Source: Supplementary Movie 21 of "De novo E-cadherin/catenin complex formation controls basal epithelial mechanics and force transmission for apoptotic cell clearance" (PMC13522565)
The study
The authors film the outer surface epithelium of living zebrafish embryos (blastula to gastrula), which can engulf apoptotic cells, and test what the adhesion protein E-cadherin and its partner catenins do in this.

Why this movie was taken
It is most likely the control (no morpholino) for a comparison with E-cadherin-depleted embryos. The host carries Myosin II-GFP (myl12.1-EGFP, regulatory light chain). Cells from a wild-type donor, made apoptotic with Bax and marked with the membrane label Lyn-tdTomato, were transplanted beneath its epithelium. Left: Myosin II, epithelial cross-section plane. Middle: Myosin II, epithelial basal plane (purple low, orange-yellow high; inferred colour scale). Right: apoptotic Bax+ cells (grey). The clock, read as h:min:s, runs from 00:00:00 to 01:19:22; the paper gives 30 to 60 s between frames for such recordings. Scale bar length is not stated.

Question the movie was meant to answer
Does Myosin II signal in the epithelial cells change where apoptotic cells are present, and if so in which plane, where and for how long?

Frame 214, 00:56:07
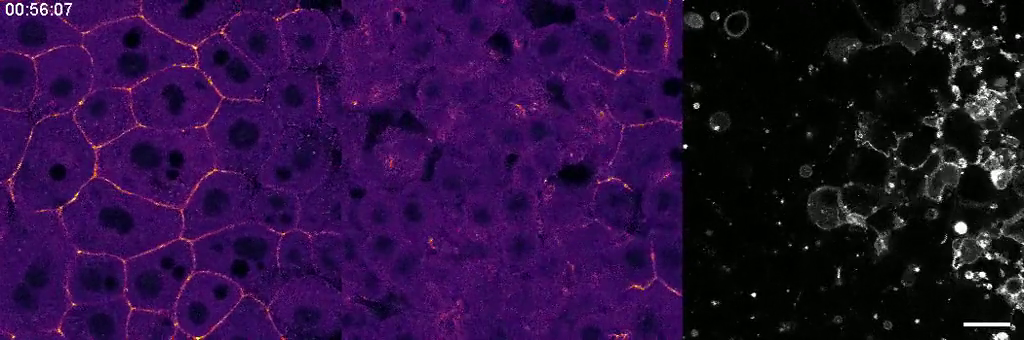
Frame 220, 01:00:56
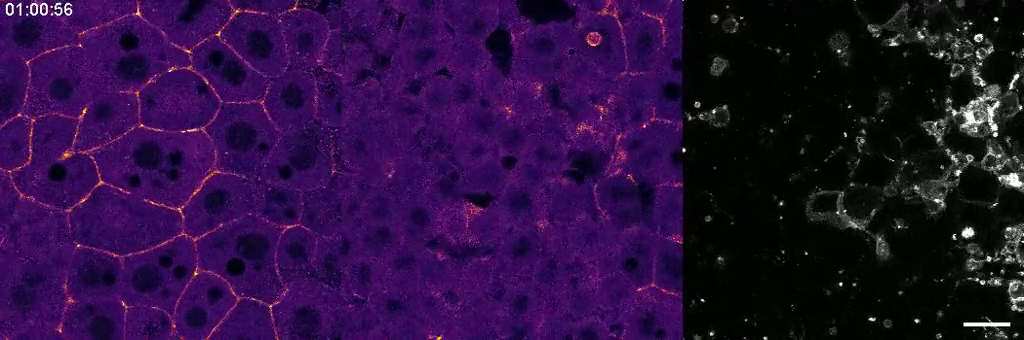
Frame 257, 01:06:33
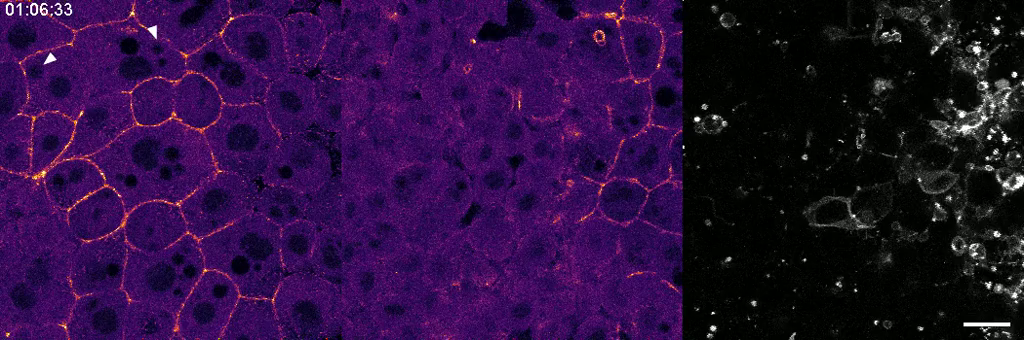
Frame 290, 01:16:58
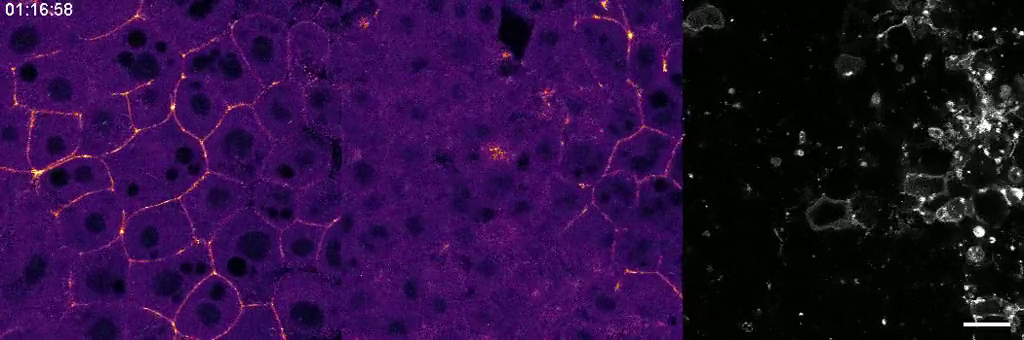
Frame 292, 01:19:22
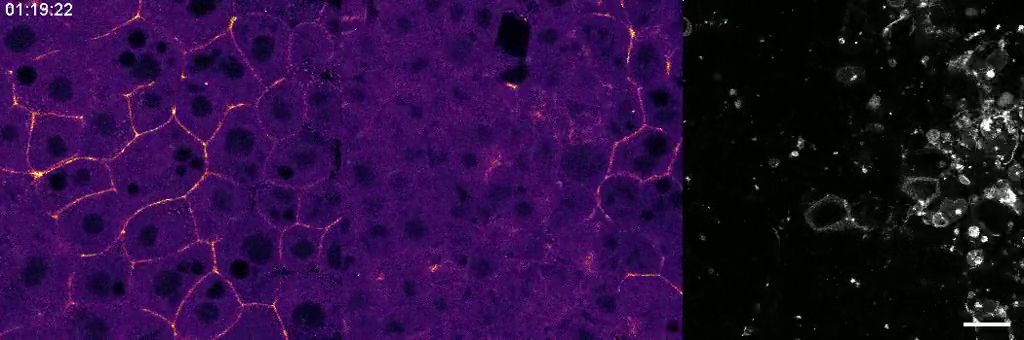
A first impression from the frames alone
Another compact basal Myosin II ring disappears and reforms at 5-6 min spacing with no matched target. Seen: a compact, intense ring at 01:00:08-01:00:56, reformed nearby at 01:05:45-01:07:21, gone by 01:08:09, and back at 01:11:21-01:12:09. No Lyn-marked body could be matched to it and no clear new compartment follows. Inference: three appearances at roughly even spacing suggest an excitable or oscillating contractile site, such as a stalled cup on unlabelled cargo or a coat on an existing vesicle. Three events cannot establish a period. It is in a different cell from the other recurrent site, so recurrence may be a general property.

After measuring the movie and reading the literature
Myosin ring returns three times beside one nucleus
In one surface cell of a zebrafish embryo, a small ring of the contractile protein Myosin II appears and disappears three times at nearly one spot beside the nucleus, probably coating material already inside the cell, although what the ring surrounds was not identified.

When embryonic surface epithelium eats a dying cell, the paper reports one Myosin II pulse, which gathers at the cup and leaves quickly once the target is inside. The first reader noticed a ring that comes back.

What cannot be told comes first. The movie has single planes every 48 s, no actin and no phagosome marker, so what the ring surrounds, whether it is the same body each time, and whether it contracts are all untested.

The ring itself is real: 3 of 3 appearances, in one cell. It is present at 1:00:08-1:01:44, 1:05:45-1:07:21 and 1:11:21-1:12:58, with peak scores of 65, 91 and 59 against 6-12 for the 99.9th percentile elsewhere. Different cells can be ruled out; slightly different positions cannot, because the centre shifts by roughly half to one ring width each time. Intervals of 6:25 and 4:48 do not establish a rhythm.

The reader saw no following compartment. A dark body is visible between episodes 1 and 2, but it is darker than the earlier nuclear shadow in only 2 of 4 frames, and no such body is clear around episode 3. The reader matched no donor target. Donor signal was high at the site before the first ring and lower as it formed, but rose again afterwards, so this stays undecided.

The best reading is a Myosin II coat on material already inside the cell, about 60%. The plane cuts this cell's side junctions, and rings touch at 1:06:33. A second place in this movie had three episodes, the last round a dark vacuole already visible. One region in a p120-catenin-depleted embryo had four. In total 3 places showed 10 episodes, with a clear dark body beforehand in only 3. The p120 rings lie up to about 20 pixels apart. E-cadherin-depleted epithelium gave no clean closed ring, apart from one broken ring-like figure; the alpha-catenin test failed, and one published uptake showed no recoating in about 3 min.

The main rival is repeated uptake at one spot, each with its known pulse, about 28%; it may well explain the first ring.

The passages read do not discuss recoating; Supplementary Fig. 6D shows one ring unmarked. Repeated actin flashes on phagosomes are known. What is left as new is Myosin II doing something similar in a few cells of a living embryonic epithelium. Z-stacks every 5-10 s with actin and phagosome markers would decide it.

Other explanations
1. Separate uptakes at one favoured spot, each with the published cup-closure pulse (28%). For: donor signal before ring 1, double ring, steady shift of centres, pulse length like Movie 20. Against: no open cup seen at 48 s spacing; dark body precedes ring 2. Likely for ring 1 even if rings 2 and 3 are recoating. 2. A continuously coated vesicle moving through the optical plane (8%). For: single plane, small rings at the ends of episodes (r 3.5 and 2.5 px). Against: uncoated dark body seen in the same plane between episodes 1 and 2; junctions remain in view. Not excluded for episode 3. 3. Stalled cup on unlabelled cargo (under 4%): no cup shape. 4. Regular oscillator: not supported. Intervals 6:25 and 4:48 here, about 8 and 7 min at the second place, longer in p120 MO. 5. Artefact: excluded by distinct frames and scores far above background.

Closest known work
PMC2920849 (opened) is nearest: repeated actin 'flashes' as cages round phagosomes in macrophages, citing similar flashes on Listeria in epithelial cells and on latex-bead phagosomes. Same: transient, repeated shells on internalised cargo. Differs: actin, pathogen cargo, cultured cells. PMC13522565 (source, opened): one Myosin II pulse per uptake. PMC10581180 (opened): F-actin contractile rings round hypha-containing phagosomes. PMC4359923 (not opened, abstract): Myosin II on contracting actin coats of fused secretory vesicles. What is left as new: Myosin II, rather than actin, recurring as rings in embryonic epithelium near apoptotic cells, in 3 cells. The searches run returned no such report; they were limited to titles and abstracts of open papers.

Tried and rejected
Display artefact, duplicate frames and arrowhead contamination. Dark-compartment depth: only partly supportive. Donor-target match: undecided. First profile script failed and was rerun. Ring search in alpha-catenin MO invalid: 4,092 hits, the best being cell edges and blobs. Darkness at the second place is contaminated by nucleus and neighbouring vacuole, so the montage was used. Period and shrinkage not estimated.

